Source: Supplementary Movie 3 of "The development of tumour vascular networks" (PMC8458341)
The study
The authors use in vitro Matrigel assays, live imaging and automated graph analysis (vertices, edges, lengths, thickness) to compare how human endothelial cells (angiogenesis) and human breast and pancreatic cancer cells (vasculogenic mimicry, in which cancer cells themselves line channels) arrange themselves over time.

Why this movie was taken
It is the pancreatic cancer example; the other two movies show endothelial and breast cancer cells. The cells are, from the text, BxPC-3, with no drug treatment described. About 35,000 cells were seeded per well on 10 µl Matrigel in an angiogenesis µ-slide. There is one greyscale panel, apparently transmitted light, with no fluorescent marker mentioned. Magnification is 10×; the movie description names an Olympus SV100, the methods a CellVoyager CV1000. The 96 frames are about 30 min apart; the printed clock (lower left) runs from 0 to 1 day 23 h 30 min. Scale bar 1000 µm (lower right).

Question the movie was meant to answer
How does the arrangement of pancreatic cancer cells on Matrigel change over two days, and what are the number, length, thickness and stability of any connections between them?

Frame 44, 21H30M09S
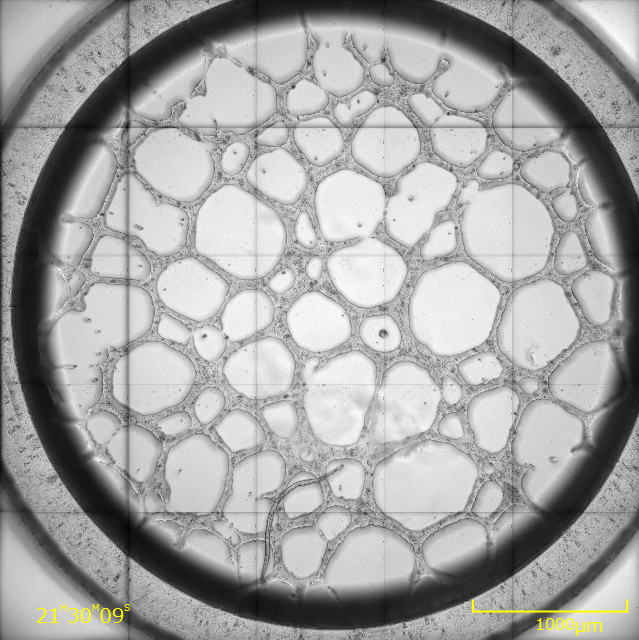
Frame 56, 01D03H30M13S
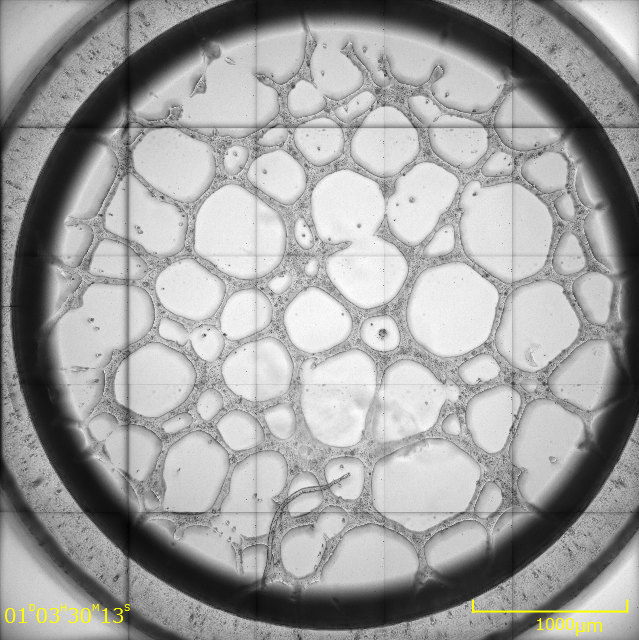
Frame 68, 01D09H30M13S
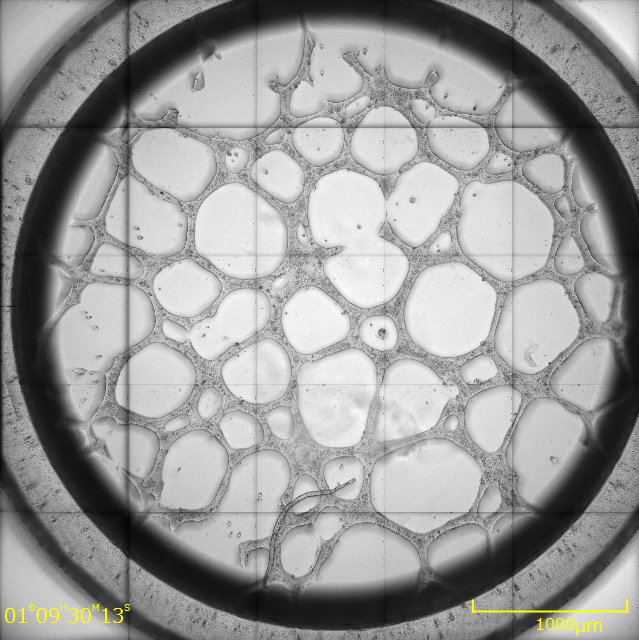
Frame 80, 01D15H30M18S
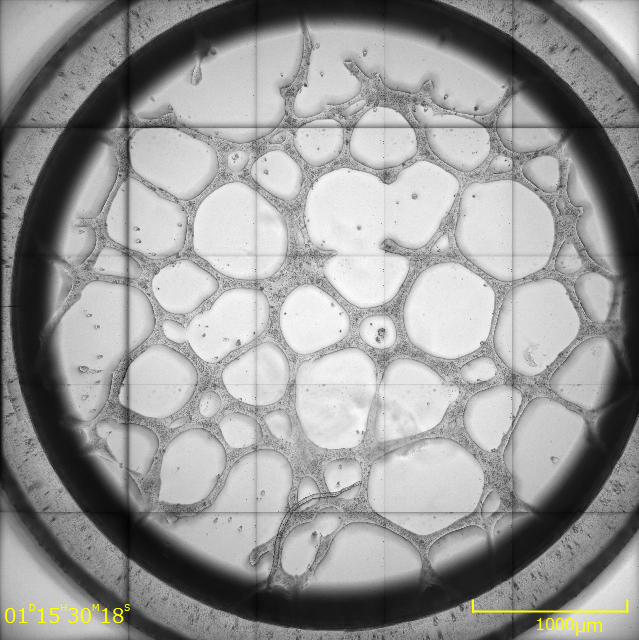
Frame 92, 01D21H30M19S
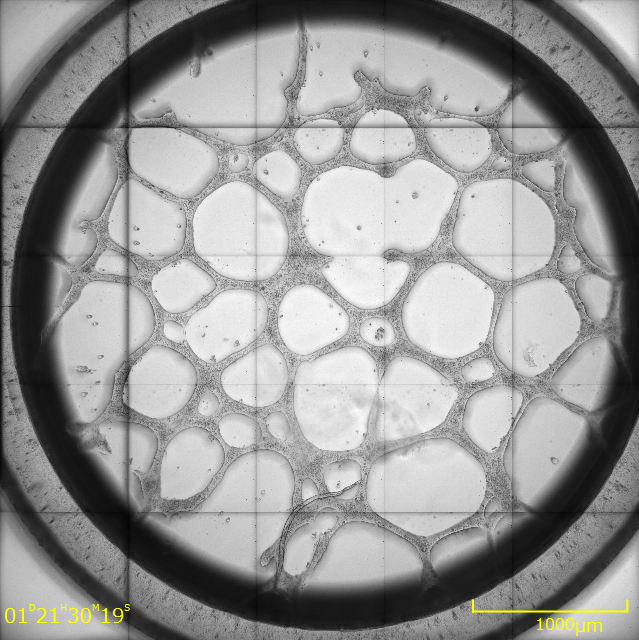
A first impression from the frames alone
Cusps with no visible strand between them hold for about 8 h, then recoil abruptly. The frames show the beaded chain coming apart at about 28 h. The two cusps then face each other across roughly 100 µm without retracting, although a freely cut tissue end should shorten steadily. Between 36.5 and 37 h the separation about doubles, then increases more slowly. Something must have carried load in the apparent gap, or held each cusp, until it failed. It could be a thin process or retraction fibre, a strand of remodelled matrix, or local grip on strained gel. A caveat the notes miss is that a vertical stitching seam runs through both cusps and along the gap, so a thin strand parallel to it could be hidden. A load-bearing matrix or membrane thread outlasting the visible cells would matter for graph analysis, because a link scored as lost would still be mechanically connected.

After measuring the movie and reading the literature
Parted tissue tips hold, then spring apart together
At one of six examined breaks in a pancreatic cancer cell network on gel, a bridge looked parted for about eight and a half hours while its two facing tips stayed sharp and in place, and then both tips sprang back within one half-hour frame, which suggests, but does not show, that a link too fine to see was still carrying tension.

Pancreatic cancer cells on Matrigel settle into a net of cords. The question was whether one cord, after it seemed to break, stayed mechanically joined. No label, raw tile or laser cut is available, so a hidden link can only be inferred, and the delayed recoil was seen at 1 of 6 breaks examined, in one well.

The pixels support most of the observation. A thin beaded chain between two cusps loses visible continuity at frame 57, 28 h. From frame 60 to 74 the cusps stay 140 +/- 6 µm apart. Between frames 74 and 75 both spring back in opposite directions at 115 µm/h, then more slowly, with a time constant of 1.7 h, and their sharp tips become round. The image does not shift, and no comparable motion occurs elsewhere.

Two details need correcting. A dark bead or spike remains on the axis, so the unseen stretch is only about 60-80 µm. And the seam lies about two pixels beside the axis, its darkness unchanged by the recoil, so it does not hide an ordinary strand. A submicron process would still be invisible at 6.4 µm per pixel.

Comparisons cut both ways. At (225,333) a visible strand lasts until the frame before recoil, so a tense break can recoil at once. But the left gap of the same cusp held for hours after parting and then crept open without a jump, and another chain kept aligned beads across a gap without recoil. So neither a plateau nor aligned beads prove load. What remains is simultaneity: two cusps releasing within one interval suggest a shared load. Three debris spots moved outward with the cusps, against what slipping grip predicts, but that motion does not stand out from noisy controls and is not counted.

I favour an unseen link at about 0.65, more likely a stretched cell process than a matrix strand. Independent loss of grip is the main rival.

The other two movies gave no second case, though not every break was followed. The paper does not discuss the event. Its Fig. 1c shows the same well, with the link drawn at 24 h and erased at 36 h, before recoil; one edge hardly alters its averages. Figs 2, 3 and 5 were read as captions only. Force transmission through matrix across cell-free gaps, and lasting condensation of Matrigel under cords, are already described for endothelial networks. What is left is one suggestive case of a known kind in tumour cells.

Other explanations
(a) Each cusp gripped the gel independently, then let go (about 0.22). For: the left gap shows parted ends can hold and creep. Against: both released within the same 30 min. Debris moved outward rather than back toward the gap, but that test is inconclusive. Grip may also have shared the load with a link.

(b) Active contraction or detachment set off elsewhere (about 0.1). Against: no comparable motion elsewhere and no global shift. Not excluded for a local contraction of both cusps.

(c) Ordinary visible strand hidden by the seam, or a display artefact (about 0.03). Against: the axis is 2 px from the seam, seam darkness does not change on recoil, and there is no shift or splice.

(d) Thin process versus matrix thread: not distinguishable at 6.4 µm/px in transmitted light.

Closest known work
Nearest opened: PMC4133044 (passages), a model of endothelial networks on compliant matrix. Strain 'bridges' cross cell-free lacunae, new connections form along them and others break; it cites Vernon and Sage for matrix ribbons radiating from endothelial cells in Matrigel. Same: force carried through matrix across a cell-free gap. Differs: a connection forming, not a link outlasting a broken cord; no recoil in the passages read; endothelial.

PMC6327038 (opened at passages): endothelial networks on Matrigel and fibrous matrix. Traction recruits and condenses matrix under the cords, aligned fibres span neighbours up to 300 µm, with limited elastic recovery after lysis. Same: plausible material for a residual strand. Differs: no cord rupture or delayed recoil in the passages read.

PMC11118126 (abstract only): smooth muscle cells communicate by traction through Matrigel with collagen. PMC7617726 and PMC9950420 (abstracts only): retraction fibres with membrane tension and swellings.

Left as new: one instance, in tumour cells, of an apparently parted cord recoiling hours later. The ten searches found no report of it; they match titles and abstracts only.

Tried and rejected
Seam hiding an ordinary strand: rejected by column profiles; a submicron process is not excluded. Drift or splice at frame 74: rejected. Repeats in the main movie: none among the five other breaks. The left gap opened gradually; (225,333) recoiled with no delay; (190,97) separated without a plateau; (83,363) showed aligned beads and a gap without recoil, and re-approached; (200,154) was seen by eye only, its strand parting and folding back without a plateau. Debris as a gel-motion test: inconclusive against its own controls. Not run: synthetic strand injection; following every break in Movies 1 and 2.

